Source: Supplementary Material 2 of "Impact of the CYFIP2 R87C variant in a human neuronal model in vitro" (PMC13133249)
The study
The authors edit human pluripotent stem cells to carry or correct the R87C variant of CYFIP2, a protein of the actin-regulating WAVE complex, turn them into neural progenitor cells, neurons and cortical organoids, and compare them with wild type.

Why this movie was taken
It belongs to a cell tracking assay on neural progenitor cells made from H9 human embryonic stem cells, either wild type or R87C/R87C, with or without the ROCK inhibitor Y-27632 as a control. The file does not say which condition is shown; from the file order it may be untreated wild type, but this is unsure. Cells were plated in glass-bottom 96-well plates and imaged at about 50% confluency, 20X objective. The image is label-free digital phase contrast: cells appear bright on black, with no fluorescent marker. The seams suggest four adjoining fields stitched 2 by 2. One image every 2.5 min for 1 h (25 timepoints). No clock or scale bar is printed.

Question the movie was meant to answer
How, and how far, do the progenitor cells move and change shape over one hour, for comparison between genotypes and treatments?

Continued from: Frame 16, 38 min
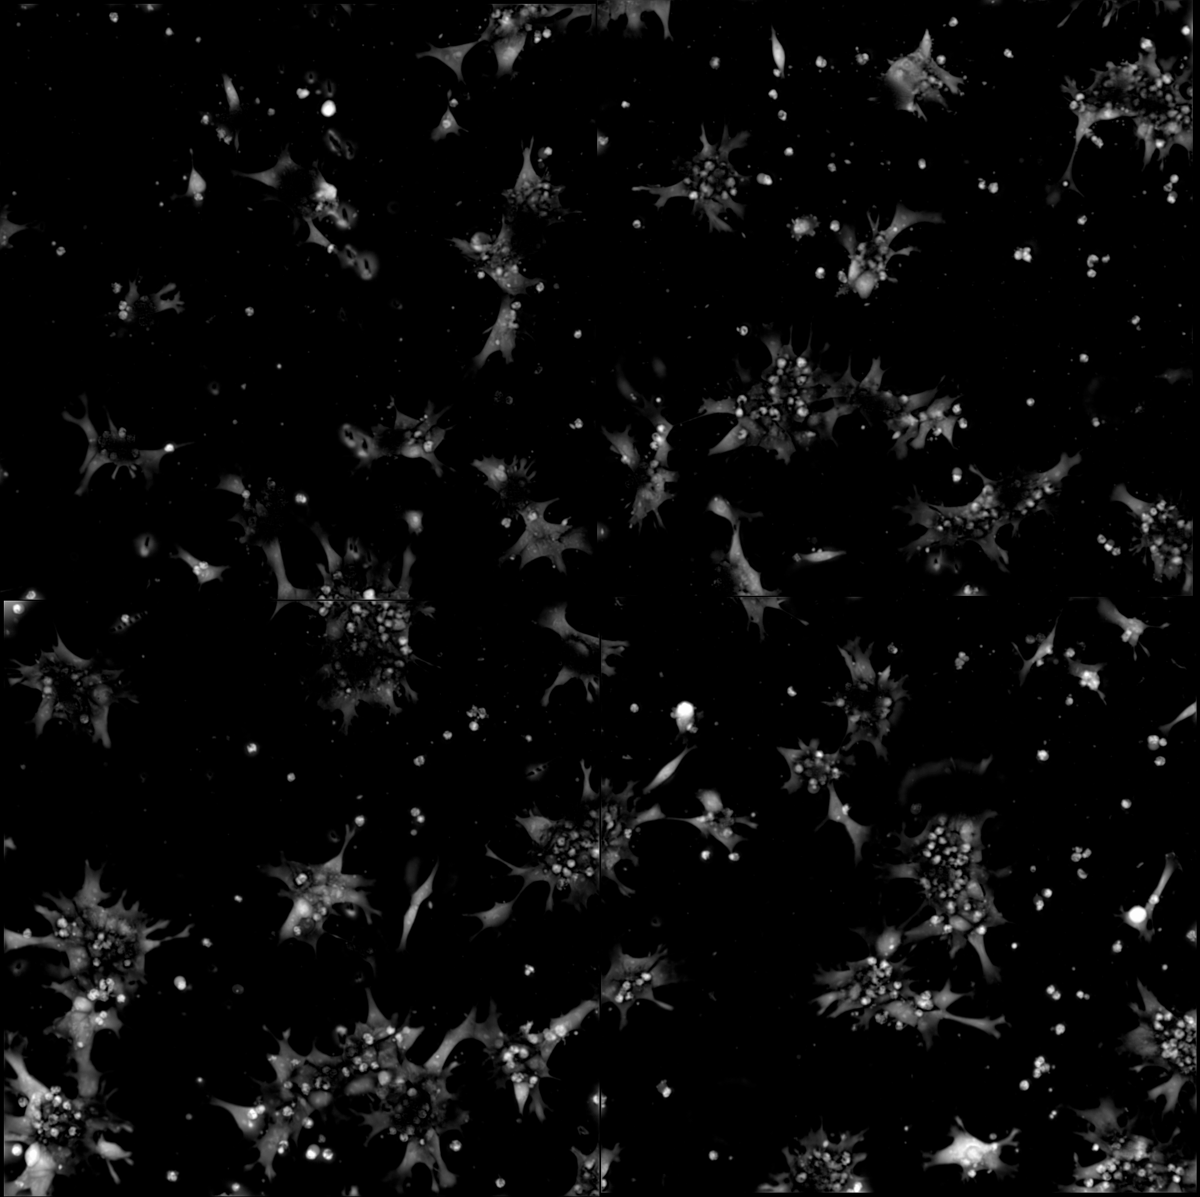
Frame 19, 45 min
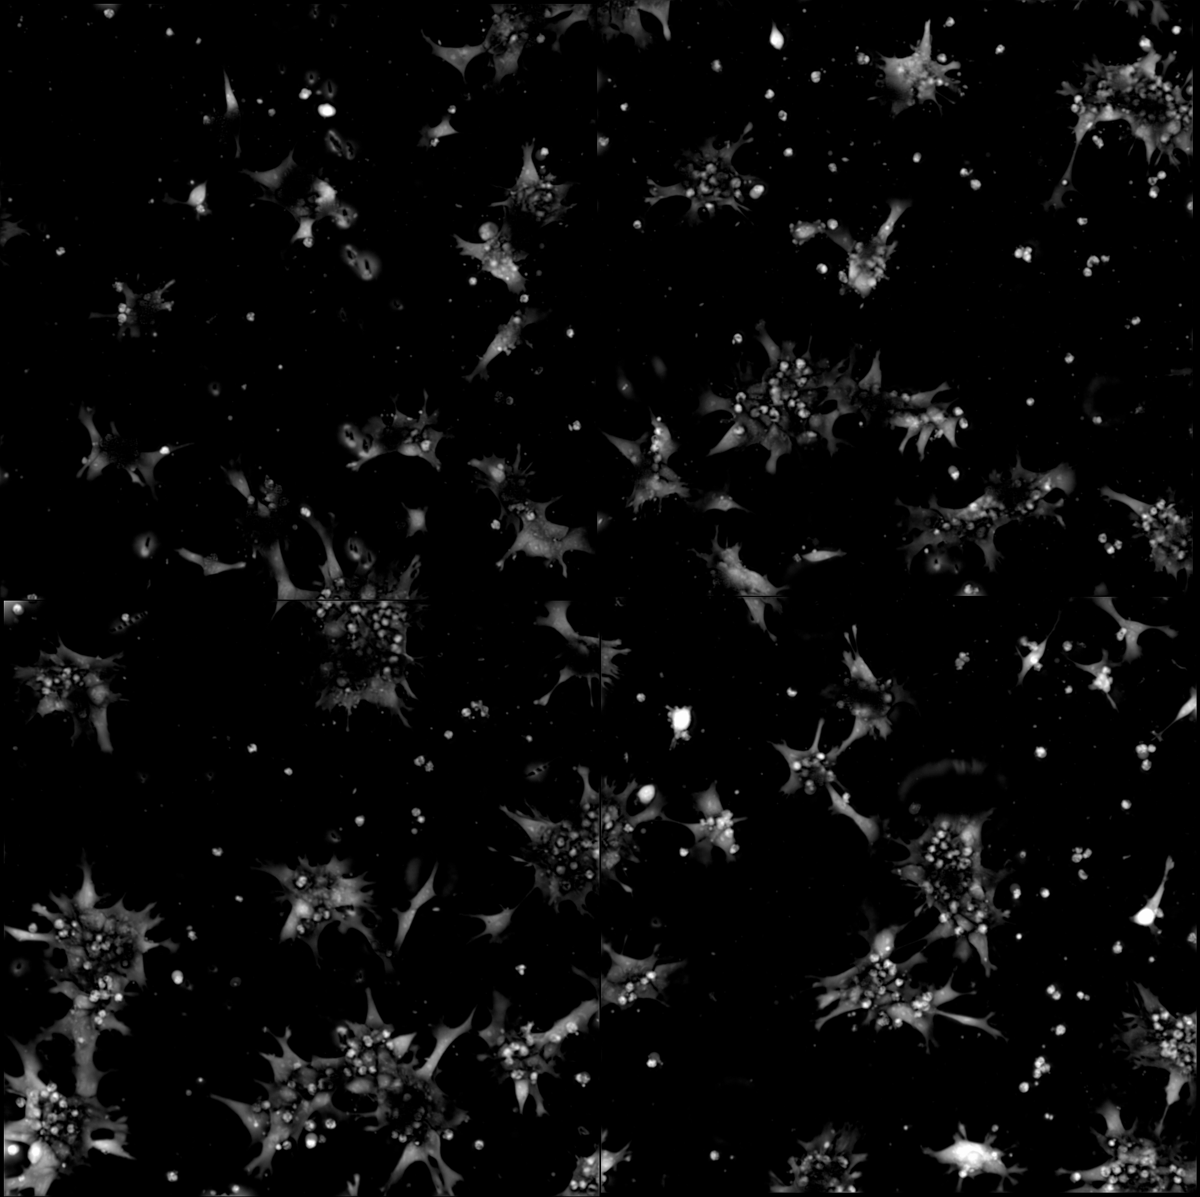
The progenitors keep trading contacts, and another one suddenly gives up its shape. A spindle-shaped cell beside a large island stays nearly five times longer than wide to 40 min, when its free tip appears to touch the foot of the rounded cell, then by 42 min is a bright oval body at its island-facing end. Collapse toward one end fits loss of adhesion at the other while myosin II tension persists; contact inhibition at the touched tip is possible, as is early rounding for division or death.

The two cells that rounded up earlier do not divide. One regains a broad base and becomes a teardrop along its retained process. The other carries short, knob-like projections that resemble blebs, as expected of a contracted cortex, though blebs also accompany death. The mitotic reading is weaker, at least for the first.

Two narrow necks part between 40 and 42 min: one frees the flat cell from the lower cluster, the other frees the lowest member of a three-part chain, which then spreads a broad, ragged edge where the neck was. Protrusion thus seems to restart soon after release. An island's curved arm meets the small star-shaped cluster by 45 min, renewing a bridge absent at 40 and 42 min. Most islands still hold position.

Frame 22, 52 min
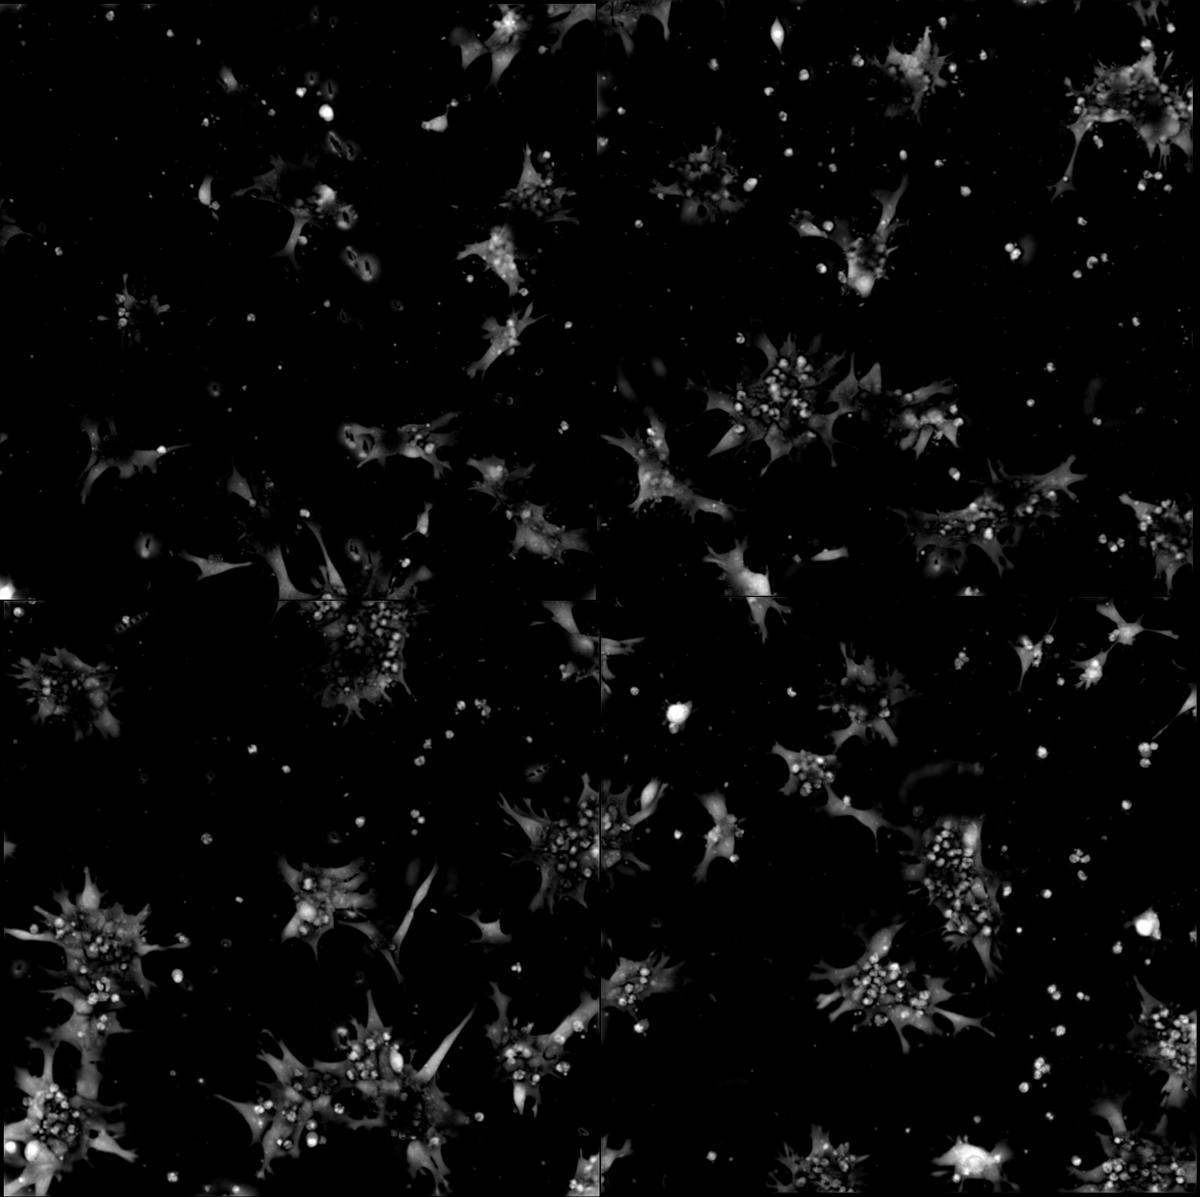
The progenitors' collapses are proving reversible in some cells and not in others. The spindle-shaped cell that had become an oval body beside its island stays compact to 48 min, starts to lengthen by 50 min, and by 52 min is a tapered cell more than twice as long as wide, lying along a rim arm. Collapse took one frame but recovery is gradual, as expected if contraction is sudden and adhesion and protrusion must be rebuilt, so mitosis or death is unlikely. The teardrop cell does the opposite: its process shortens and is gone by 52 min, leaving a bright compact body. The first rounded cell stays compact and undivided.

The four-armed cluster finally loses its thread to the large island between 50 and 52 min, after about 45 min of contact, and then elongates along a single axis. Probably release removed the sideways pull and let contraction clear the remaining side arms, but the cluster has not yet travelled.

Other contacts form. A small star-shaped progenitor and its triangular neighbour, briefly joined earlier in the hour, meet again by 48 min. The flat cell released by the lower cluster is joined by 50 min to the three-armed cluster above, so one cell has changed groups. Most islands stay put.

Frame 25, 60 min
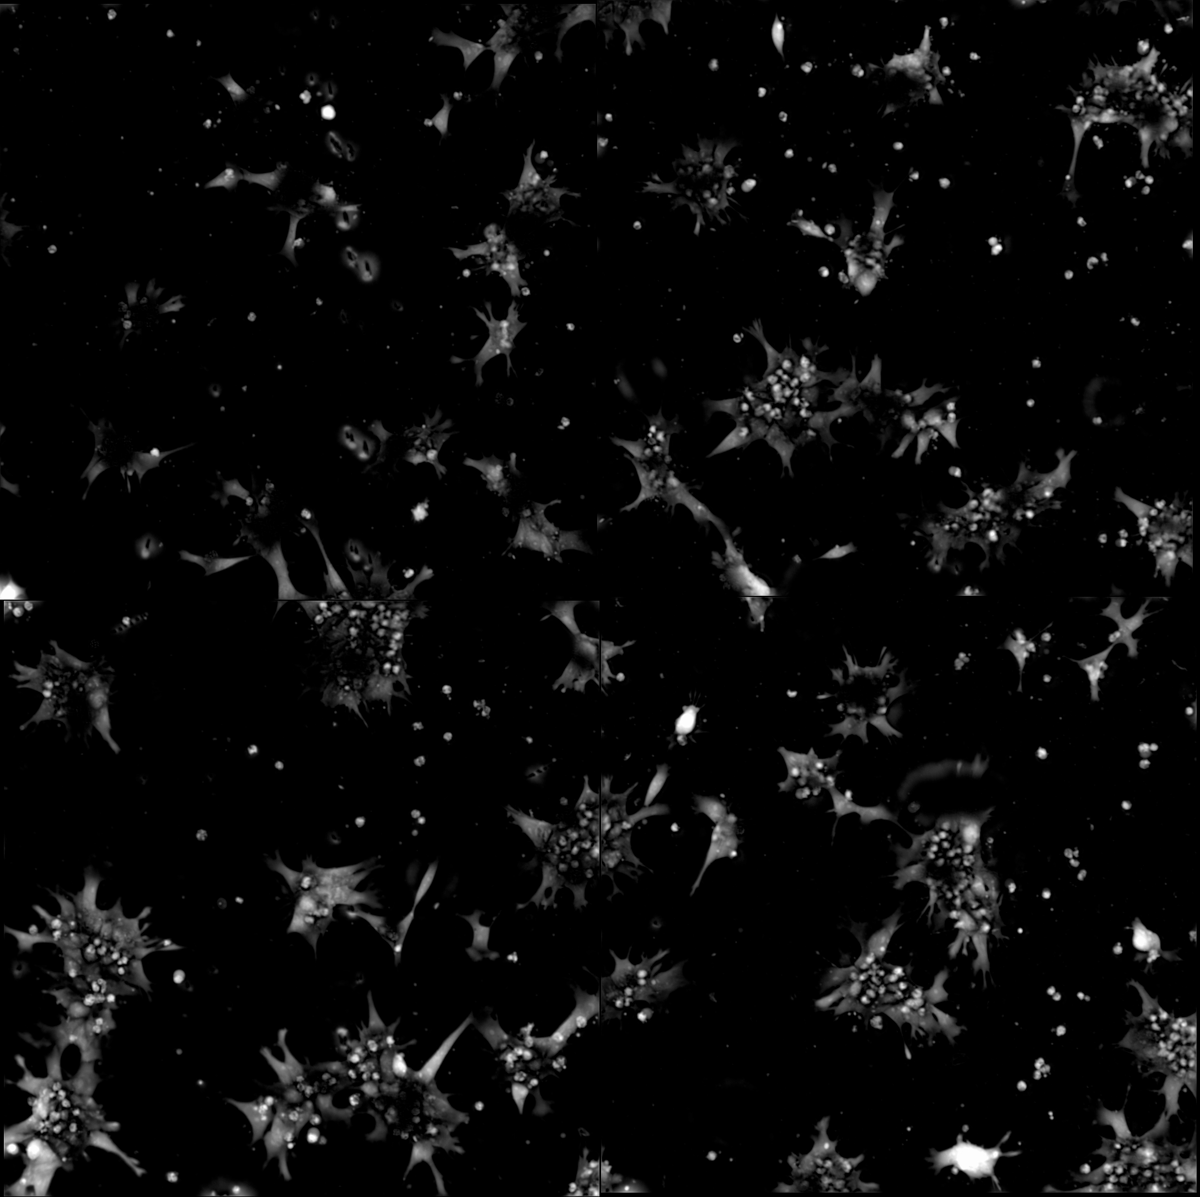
The progenitors end the hour still trading contacts, and a renewed link appears to reshape a whole cell group. The three-armed cluster and the group below it are apart at 55 min but joined by 58 min through a long bridge that includes the flat cell taken up earlier. The lower group then narrows along that axis and loses side arms, as expected if adhesion at the junction lets tension pass between them. Other old partners meet again by 58 min: two islands at the field's edge, two neighbouring islands through their rim arms, and the lone cell with the group that held it by a thread at the start.

In contrast, the island arm that had met the small star-shaped cluster lets go by 58 min, and a cell entering from the field's edge holds its long, thin tail to 55 min and has pulled it in by 58 min, probably by myosin II. A small lone spindle becomes a bright, ragged ball by 60 min, cause unknown.

The two earlier rounded cells remain undivided: the first lengthens into an oval with a frayed end and then fine spikes, the other regains a ragged foot, further weakening the mitotic reading. Over the hour, most islands reshape far more than they travel; this alone cannot identify genotype or treatment.

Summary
Neural progenitors balance actin-driven protrusion against myosin II contraction, while adhesion decides which contacts survive. In other cells, CYFIP proteins within WAVE couple Rac1 to Arp2/3 and protrusion, and R87C makes WAVE easier to activate (PMC7348743), whereas ROCK promotes contraction. Molecular activity is not visible here.

Over the hour, most islands held position while rim cells extended and withdrew arms. A long process between a polygonal cell and a small group lasted to 12 min and was gone by 15 min; other necks parted at 20–22 and 40–42 min. A four-armed cluster and a large island joined by 5 min, shared a thread that lasted to 50 min, and were apart by 52 min. New links also formed, such as the crescent-shaped cell's contact by 20 min. The polygonal cell became a teardrop by 30 min and a bright ball by 38 min, and never divided. A spindle-shaped cell collapsed by 42 min and lengthened again from 50 min. Two clusters joined at 20–32 min were apart from 35 to 55 min and bridged again by 58 min.

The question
The movie answers partly. It clearly shows how the cells change shape: rims remodel between successive images, long contacts hold and then release, and some cells round up (32–38 min) or recover (5–8 and 50–58 min). How far they move is less clear. After correcting for drift, 22 groups that could be matched between 0 and 60 min shifted by a median of about one sixth of their own diameter and at most two thirds; groups that merged or split were left out, which favours the steadier ones. The former polygonal cell ends less than a cell length from its start. Without a scale bar I cannot give speeds, and crowded islands hide individual paths. In the other three films of this assay, a smaller part of the cell-covered area changes between images (about 17–25%, against 29% here), but cell density and brightness differ and none is labelled, so genotype or Y-27632 effects cannot be read from this.

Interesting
First, progenitors re-form contacts they have lost: at least six pairs of cells or groups join, part and join again within the hour. In the two clusters, a flat cell explains it: it left the lower cluster at 40–42 min, was joined to the upper one by 50 min, and became part of the new bridge at 58 min. The re-joining is fairly certain. In the other pairs the cause is not known; partners may simply stay within reach, or traces left on the substrate may guide regrowth. Membrane labelling and faster imaging would test this.

Second, contacts fail abruptly after thinning, suggesting stored tension; one cell collapsed into a ball as its thread was lost at 5 min. Yet the four-armed cluster's thread survived thin for about half an hour, and a free-ended arm thinned too, so thinning alone does not predict release. I am moderately confident of tension; laser cutting with recoil measurement, or Y-27632 and blebbistatin in identified wells, would test it.

Third, rounding was reversed within 2.5 min in one lone cell and over 10–15 min in the spindle-shaped cell, while the former polygonal cell only lengthened into an oval and stayed compact. Transient contraction fits the first two; arrest, stress or slow mitosis could explain the third, and I am unsure which. Live DNA, myosin and caspase reporters, followed beyond one hour, would separate these.

